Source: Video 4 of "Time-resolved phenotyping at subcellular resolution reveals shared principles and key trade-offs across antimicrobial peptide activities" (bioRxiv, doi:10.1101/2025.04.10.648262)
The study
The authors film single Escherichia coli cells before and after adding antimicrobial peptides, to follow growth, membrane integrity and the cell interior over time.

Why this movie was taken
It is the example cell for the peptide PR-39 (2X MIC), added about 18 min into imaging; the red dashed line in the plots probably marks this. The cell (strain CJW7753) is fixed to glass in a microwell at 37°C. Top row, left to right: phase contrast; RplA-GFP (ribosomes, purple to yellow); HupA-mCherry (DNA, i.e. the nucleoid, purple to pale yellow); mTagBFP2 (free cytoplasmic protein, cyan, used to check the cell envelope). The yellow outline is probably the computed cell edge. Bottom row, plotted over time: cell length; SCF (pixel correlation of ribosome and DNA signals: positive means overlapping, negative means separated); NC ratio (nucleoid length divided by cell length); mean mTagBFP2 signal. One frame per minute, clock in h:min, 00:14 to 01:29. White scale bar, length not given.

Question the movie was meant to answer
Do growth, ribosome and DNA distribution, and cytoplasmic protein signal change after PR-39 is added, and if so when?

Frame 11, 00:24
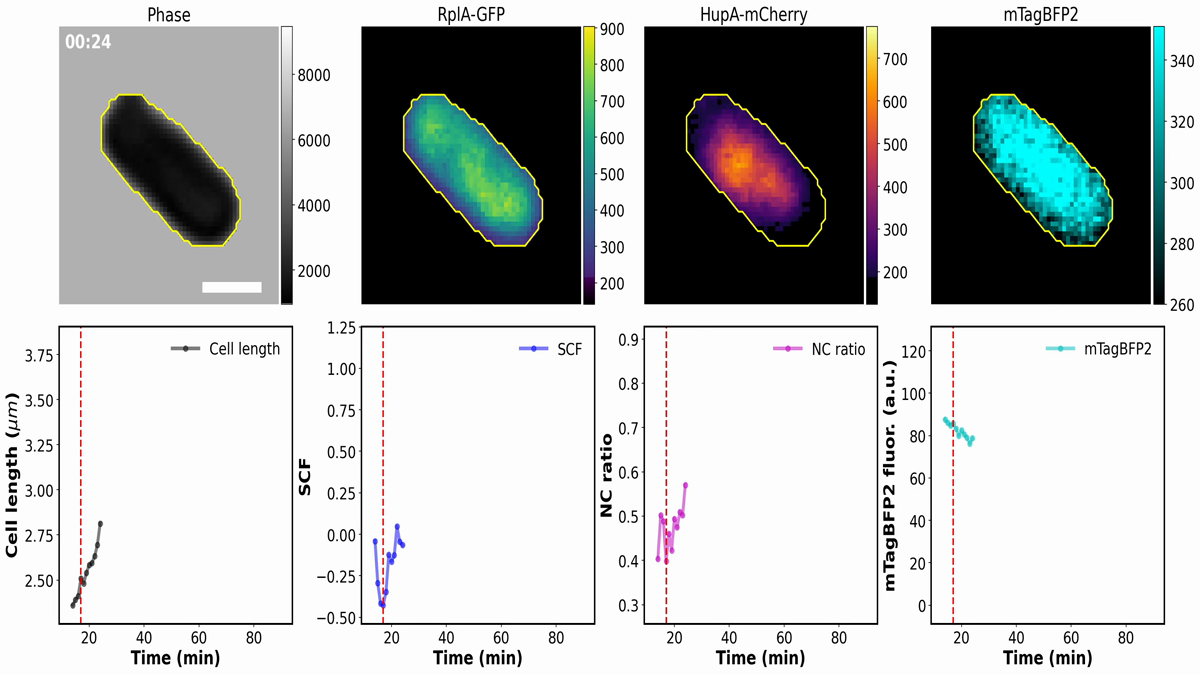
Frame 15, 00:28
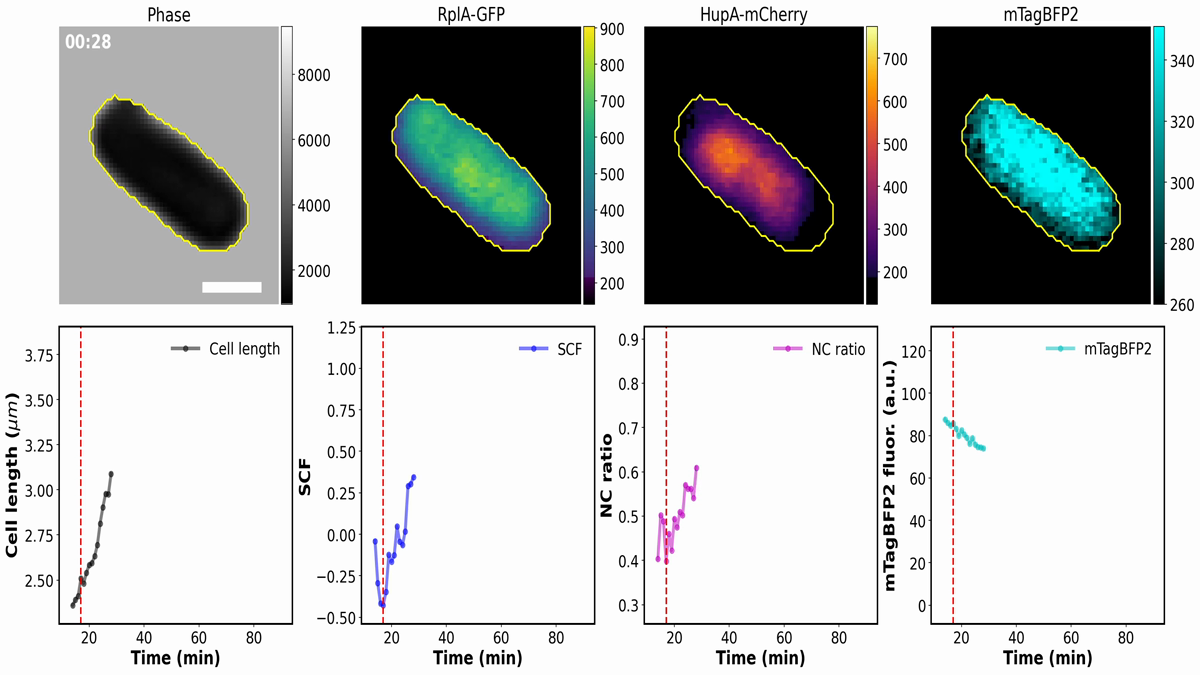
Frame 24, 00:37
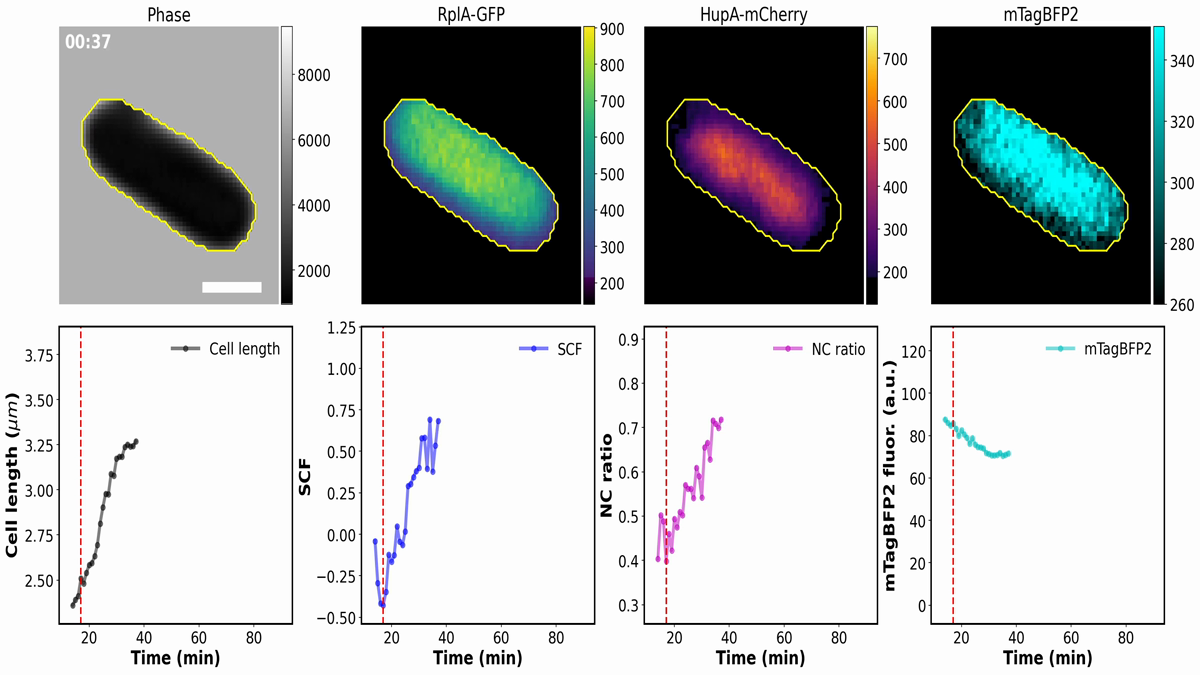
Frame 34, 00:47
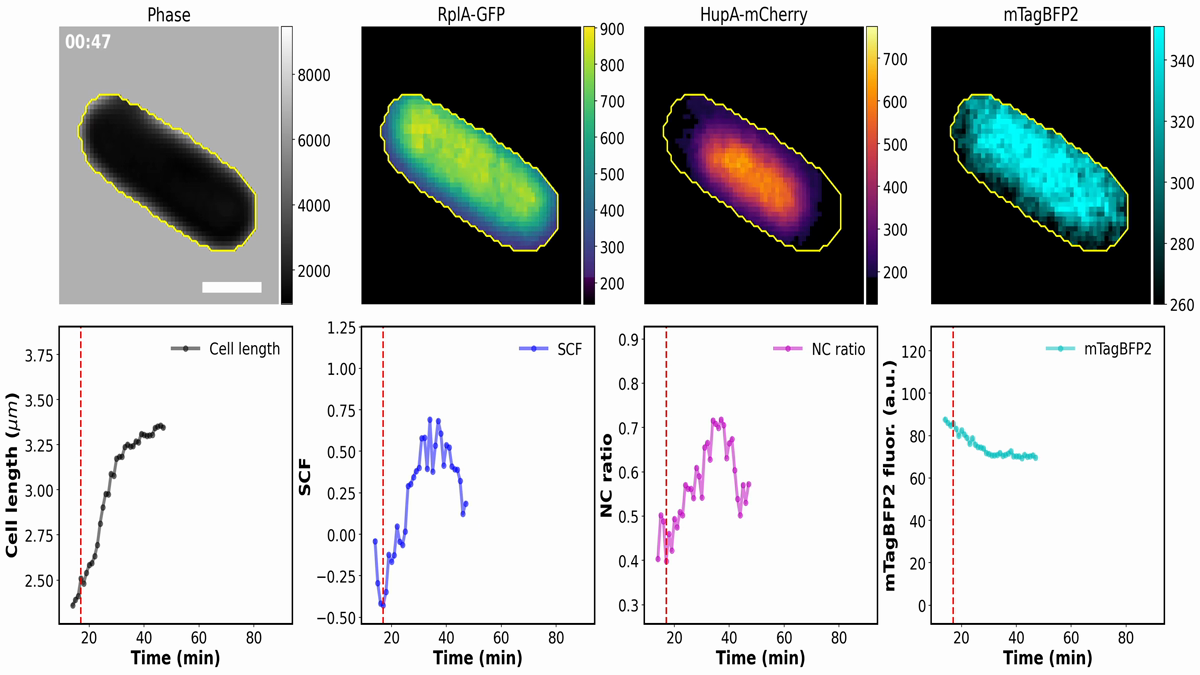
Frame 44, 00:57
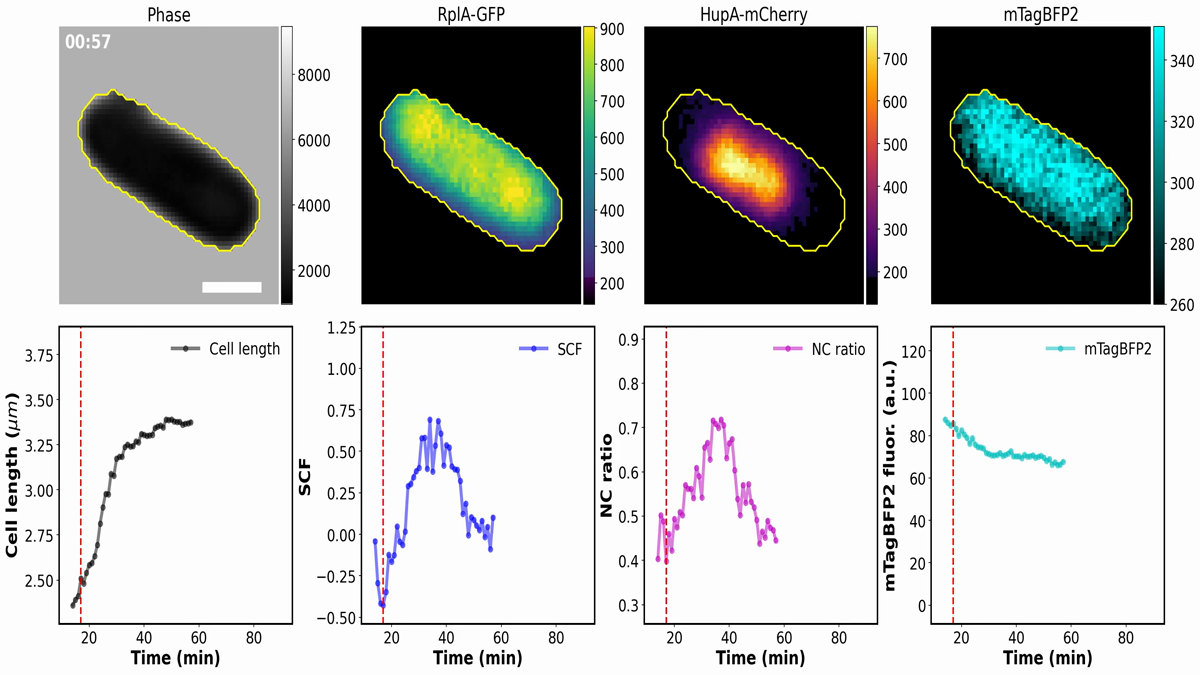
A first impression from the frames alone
Ribosome-DNA mixing depends on history: at the same nucleoid extent, overlap is higher on the way back than on the way out. Seen: near NC ratio 0.50 the SCF is about zero while the nucleoid expands (about 00:22-00:23), but about 0.39 while it compacts (00:44). At NC ratio near 0.40, SCF is about -0.42 around peptide addition but between about -0.1 and +0.1 after arrest. At 00:44 the nucleoid has already shortened while overlap persists, and SCF falls only 1-2 min later. Nucleoid extent alone therefore does not set mixing. Inference: the ribosomal particles, or the DNA mesh, changed lastingly (for example smaller particles after polysome loss, or neutralised charge), so later compaction only partly squeezes them out. The 1-2 min lag also suggests that the DNA contracts first and ribosomes follow, not that returning polysomes push it inward. The notes describe the two curves but not this loop.

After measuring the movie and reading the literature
Ribosomes stay partly mixed with re-compacted bacterial DNA
In one bacterium treated with the peptide PR-39, the DNA shrank back to its starting share of the cell length, but ribosomes were pushed out of it less completely than before; the claimed 1-2 minute delay between the two events could not be shown.

Tests that are missing come first: there is one PR-39 cell (1 of 1), no mock, rifampicin or chloramphenicol cell with this read-out, and no measure of particle size. The cause is therefore untested.

In growing E. coli, ribosomes engaged on mRNA are kept out of the DNA. In this cell, after PR-39, ribosomes and DNA mix while the nucleoid lengthens; then the DNA condenses and the two partly separate. The first reader proposed that the return path differs from the outward one, and that DNA contracts 1-2 min before ribosomes leave.

I digitised the plots and recomputed the overlap score from the pixels, matching the published one (r=0.996). At nucleoid/cell ratios of 0.44-0.51 the score averages -0.18 outward (7 frames) and +0.07 on return (9 frames). A single-valued relation with realistic noise never gave so large a gap in 1500 runs. Correcting for cell-edge curvature enlarges it (-0.57 to -0.13), and it remains after equal clipping and without the deepest baseline frames (-0.53 vs -0.17).

Several measurements go the other way. On the paper's measures there is no gap above a ratio of 0.51 (-0.03 and 0.03), although a half-maximum measure of extent shows one. Against absolute nucleoid length the upper branch reverses, and the lengthwise profile shows little or no lasting deficit (-0.54 vs -0.45; -0.58 vs -0.69). The quoted 00:44 value rests on one low length point, and the -0.42 baseline is a trough: the first frame reads -0.04 at the same ratio. Half-fall times do not order the events (overlap 44.6 min, length ratio 40-42 with wide limits, DNA brightness 47-50). The lag should be dropped.

The published class II averages have a shallow late minimum, about -0.12 for PR-39 at a ratio near 0.36 and -0.06 for Bac7, which fits incomplete re-segregation. Their apparent full loop is not safe evidence: overlap was averaged over 12 points, and a 5.5-min shift from a trailing window would close or reverse it. In one CecA cell segregation recovers, with heavy clipping.

The paper plots both curves against time but does not compare them at matched compaction in the parts read. The nearest known work, Bakshi et al., already holds that ribosomal particle state sets mixing. What is left as new is a compact nucleoid that keeps some ribosomal signal after PR-39. Smaller particles, altered charge and an altered mesh cannot be told apart. I put a lasting partition change at about 60%, for this cell.

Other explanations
1. Geometry and metric. For: the cell grows from 2.36 to 3.35 um and the eroded area from 276 to about 465 pixels; changing erosion changes the SCF sign; the axial gap is small or reversed at matched absolute length. Against: edge-corrected gap of 0.44 and the GFP ratio persist. A certain contributor; about 25% as main cause.

2. Noise and baseline choice. For: first frame -0.04, trough -0.43, single low NC at 00:44. Against: noise null 0 of 1500 for the low-NC gap; edge-corrected gap persists without the trough. About 5% for the low-NC gap; the leading account of the 00:44 contrast and of the lag.

3. Cell-cycle or newborn asymmetry: the cell starts short with a ribosome-rich pole (a check profiles), so its start may be an unusually segregated state. Not separable with one cell; about 10%.

4. Display clipping. Up to 28% of late GFP core pixels saturate. Equal clipping leaves -0.57 early vs -0.15 to -0.21 late. Rejected.

5. Focus or illumination. Phase brightness drops 74 to 46 at 00:19 and jumps 43 to 86 in frame 69; SCF in frame 69 stays with its neighbours. Unlikely; focus of the first five frames cannot be excluded.

6. Smoothing, for population curves only. Figure 3F uses 12-point moving-average SCF against NC not stated to be smoothed; centring is not stated. By-eye values at NC 0.48/0.50/0.55: outward -0.23/-0.18/-0.05, back 0.03/0.06/0.15. With a 5.5-min shift: outward -0.09/-0.03/0.13, back -0.06/-0.04/0.03, so the loop closes or reverses. Undecidable without the code.

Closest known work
PMC4488752 (opened; Bakshi et al. 2015 review), nearest: polysomes are excluded from E. coli nucleoids, free subunits mix; rifampicin gives an expanded mixed state, chloramphenicol a compact state excluding polysomes and subunits. Same: particle state sets mixing. Left as new: a compact nucleoid with only partial exclusion after PR-39, in one cell plus published averages.
PMC12187137 (opened at keyword passages; same laboratory and markers): ribosomal enrichments are polysomes; rifampicin makes RplA-GFP diffuse and enrichments re-form on recovery. No matched-compaction comparison in the passages read.
PMC6338858 (abstract only): LL-37 rigidifies DNA and freezes a subset of ribosomes.
PMC12858079 (abstract only): positively charged proteins linked to an expanded nucleoid and spread ribosomes.
PMC11723945 (abstract only): proline-rich Api137 causes partly assembled 50S particles, a possible but untested source here.

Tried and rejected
- Early mask and scale failed or reproduced poorly (rmse 0.377): the frame is stretched (4.89 px vertical, 3.86 horizontal per block) and the mask was misplaced. Superseded by a check.
- First digitisation contaminated by legends for three curves; replaced by a check.
- Cross-correlation of NC and SCF: flat maxima (fall 0.92 at 0 and at +3 min), no resolvable lag.
- Simple rank test (p=0.003) ignores serial correlation; replaced by a block-resampled null.
- Display clipping as cause: rejected.
- Video 3 (CecA, one cell): pixel SCF matches plot (r=0.988, rmse 0.092). Edge-corrected -0.47 before, -0.31 after compaction, -0.51 at the end; plotted SCF -0.46 at NC 0.36. Segregation recovers, but 52% of late GFP core pixels are clipped, membranes are permeabilised, and its baseline NC of 0.55 cannot be matched.
- My earlier wording that lengthwise segregation 'recovers fully' was too strong: the late axial value is -0.44 and results differ by bin.
- Six literature searches found no SCF-NC loop; limited to titles and abstracts in PubMed Central.

